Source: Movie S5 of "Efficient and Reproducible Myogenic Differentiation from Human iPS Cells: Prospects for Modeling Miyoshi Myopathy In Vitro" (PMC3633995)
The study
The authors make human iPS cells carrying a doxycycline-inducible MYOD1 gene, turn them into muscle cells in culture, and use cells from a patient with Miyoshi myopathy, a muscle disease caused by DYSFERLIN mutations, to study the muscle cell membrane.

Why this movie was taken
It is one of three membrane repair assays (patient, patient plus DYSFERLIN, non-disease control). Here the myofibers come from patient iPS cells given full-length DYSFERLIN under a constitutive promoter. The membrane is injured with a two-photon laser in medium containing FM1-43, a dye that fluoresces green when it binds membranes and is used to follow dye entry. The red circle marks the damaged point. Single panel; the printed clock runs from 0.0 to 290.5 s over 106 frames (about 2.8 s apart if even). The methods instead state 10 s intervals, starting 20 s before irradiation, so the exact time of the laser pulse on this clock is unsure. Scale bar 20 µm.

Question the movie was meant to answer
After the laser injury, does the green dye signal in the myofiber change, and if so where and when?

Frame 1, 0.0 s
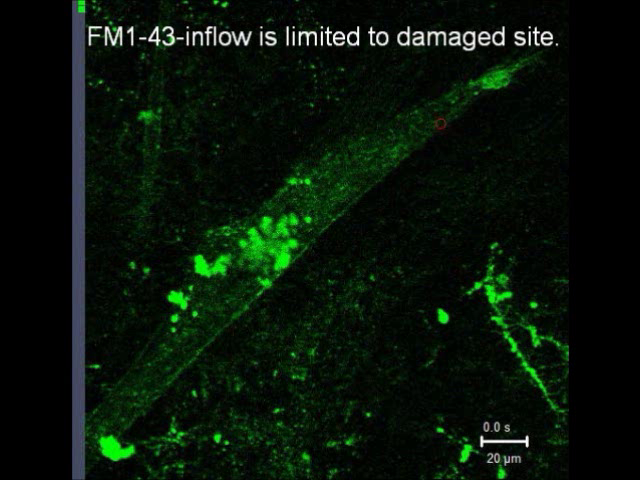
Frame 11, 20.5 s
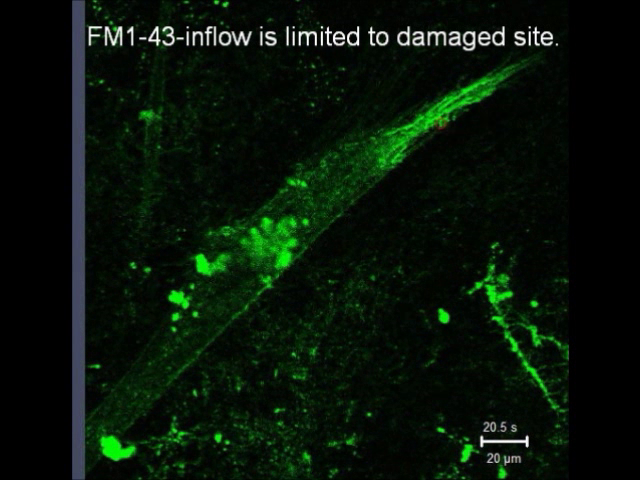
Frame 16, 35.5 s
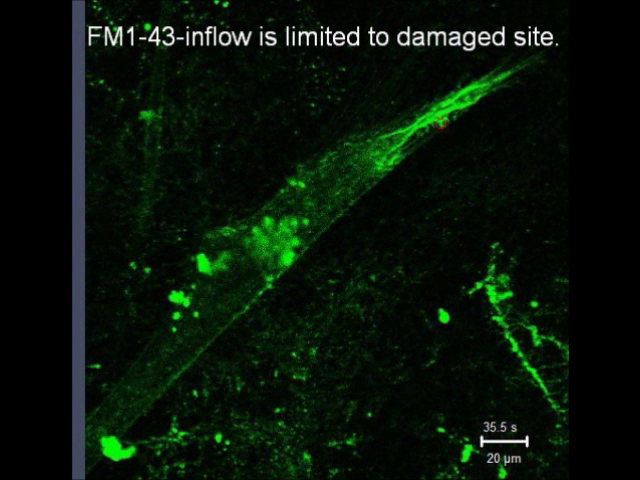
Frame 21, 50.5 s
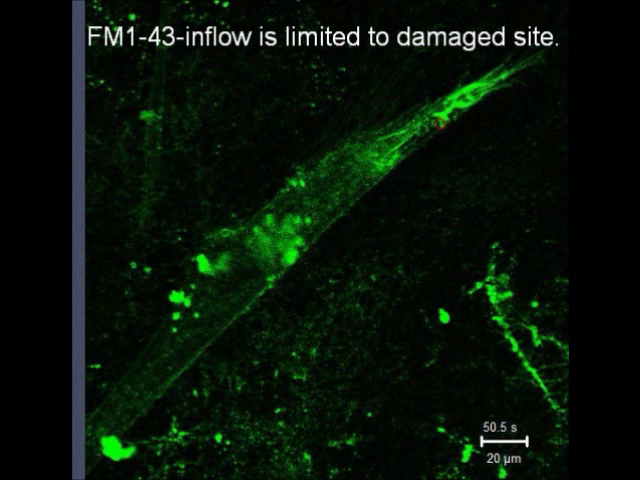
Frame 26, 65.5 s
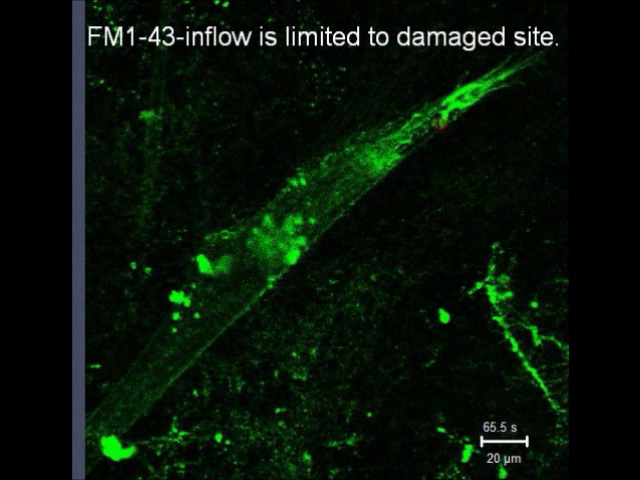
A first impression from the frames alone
A nucleus-sized tip swelling is pulled to the wound, then rounds up and creeps back. Seen: an oval swelling present before injury loses its outline as dye enters. An oval with dark gaps, probably the same structure, lies closer to the wound by 35.5 s. Around 155-170 s it shortens into a ring with a labelled core and moves back tipward with slowing steps, while the short strand at the target stays near the wound. By the end, straight strands link it to the wound region. Inference: an early contractile pull is followed by loss of attachment and viscoelastic recoil, and the body could be a myonucleus with stained envelope or a swollen membrane compartment. The summary reports similar rounding and pulling in the uncorrected fiber; the later slow return is the less explained part. Identity and continuity across the 15 s gaps are uncertain.

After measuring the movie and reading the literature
Bead in injured muscle fiber moves partway back
In one lab-grown human muscle fiber, a swelling of about 10 µm near the tip was probably dragged towards a laser wound, sat there for about two minutes, then lost a bright connection to the wound, became round and moved about 60% of the way back, for reasons not yet tested.

When a cultured muscle fiber is wounded it admits dye and calcium, and it can contract. Neither force nor calcium was measured here, and this account rests on one event in one fiber.

Before the wound takes effect an oval bulge sits near the fiber tip, 28.5 µm beyond the target. Within the next two images the tip fills with dye, the bulge is no longer seen there, and an oval with dark gaps appears halfway to the wound. That they are the same object is inferred, because the move falls between images 15 s apart. The oval then rests near 13.5 µm until 155.5 s (hand-placed centres).

Between 155.5 and 170.5 s the bright link from the oval to a blob at the target fades at its weakest point from 174 to 73 grey levels, and stays low in all 9 later images. In that step the oval becomes a circle about 10 µm across and jumps 2.9 µm towards the tip. It goes on to 22.5 µm, recovering 60% of the pull; an exponential (tau 98 ± 24 s) fits better than a line, though the steps are uneven. The blob stays in place.

The motion is thus as the first reader described. Elastic recoil is not proven. For it, a bright node beyond the body slides tipward at link loss while a side-branch end stays fixed. Against it, patch correlation of the same tip area found almost no shift, the ring travels on after the node stops, a spot across the wound also moves 1.8 µm tipward, and fainter strands to the wound persist. Drift is too small to matter, but sharpness at the tip rises, so some refocusing is possible. The nucleus reading fits size, rim and core, without a marker.

Of the two other repair movies, the uncorrected patient fiber (S4) repeats pull and rounding over about 67 µm, without return. The control (S6) shows neither, though neighbouring processes bead, so rounding alone is not special. The return is therefore 1 of 3 movies, and nothing can be said about dysferlin.

The paper describes and plots only dye entry, and Fig. 6e stops at about 20 s. The laser-wounding papers, in the passages read, do not describe this return. Contraction after membrane damage is known, as is rounding coupled to a lurch in nuclei leaving pores. I judge it a single new case of known mechanics. Deciding tests are a nuclear marker, one-second imaging across the release, and cutting the link.

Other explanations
1) Surface-tension beading or osmotic swelling of a thin injured tail, without elastic recoil (about 20%). For: diameter grows 12%; S4's tail beads and neighbours pearl in S6. Against: does not by itself give 9 µm of directed travel with abrupt link loss.
2) Active retraction of the tip segment or flow away from the wound (about 20%). For: travel continues after the node stops; the spot across the wound moves the same way by 1.8 µm. Against: begins in the step of link loss. Not excluded.
3) Focus change or different structures entering focus (about 10%). For: sharpness at the tip fork rises during the movie; the 5.5-35.5 s identity step is unobserved. Against: one continuous outline over 9 images, steady background sharpness.
4) Stage drift: rejected, 1 µm or less.
5) The body is a separate small cell or a vacuole: not excluded; changes identity, not motion.
6) Repeated frames: only holds of 21 images.

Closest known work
Nearest: PMC6627020 (passages read): deformed nuclei leaving a tight pore round up and lurch forward, named nuclear recoil. Same: rounding coupled to a step of motion. Differs: migrating cancer cells, pores, no wound or broken link. What is left as new: one instance of rounding and partial return at link loss in a wounded myotube.
PMC10499977 (passages read): membrane damage with calcium entry gives strong hypercontraction of cultured myotubes. Same: likely source of the pull. Differs: toxin, no return described.
PMC3274833, PMC7409186, PMC7432481, PMC4639325 (passages read): laser wounding with FM1-43 in muscle cells or fibroblasts. Same assay; the passages read cover dye entry, repair caps and FM-stained filaments, not a body pulled and returning. Their movies were not seen.
PMC6820550 (search abstract only): retracting liquid filaments form an end blob; a physical analogy.

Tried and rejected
Automatic outline fits before 170 s are reliable only for width, so centres there are hand seeds. Patch correlation of the tip fork gave 0.2 µm or less where template tracking of the node gave 2.5 µm; I prefer the node track because the patch contains static branches, but the conflict is not settled. Mid-fiber patches gave jumps and were not used. The S4 target could not be found by colour and was read by eye, about ±1 µm. Drift and saturation were rejected as causes; refocusing at the tip was not fully rejected. A genotype effect was not pursued. Literature searches found no match but cover only titles and abstracts of open papers.

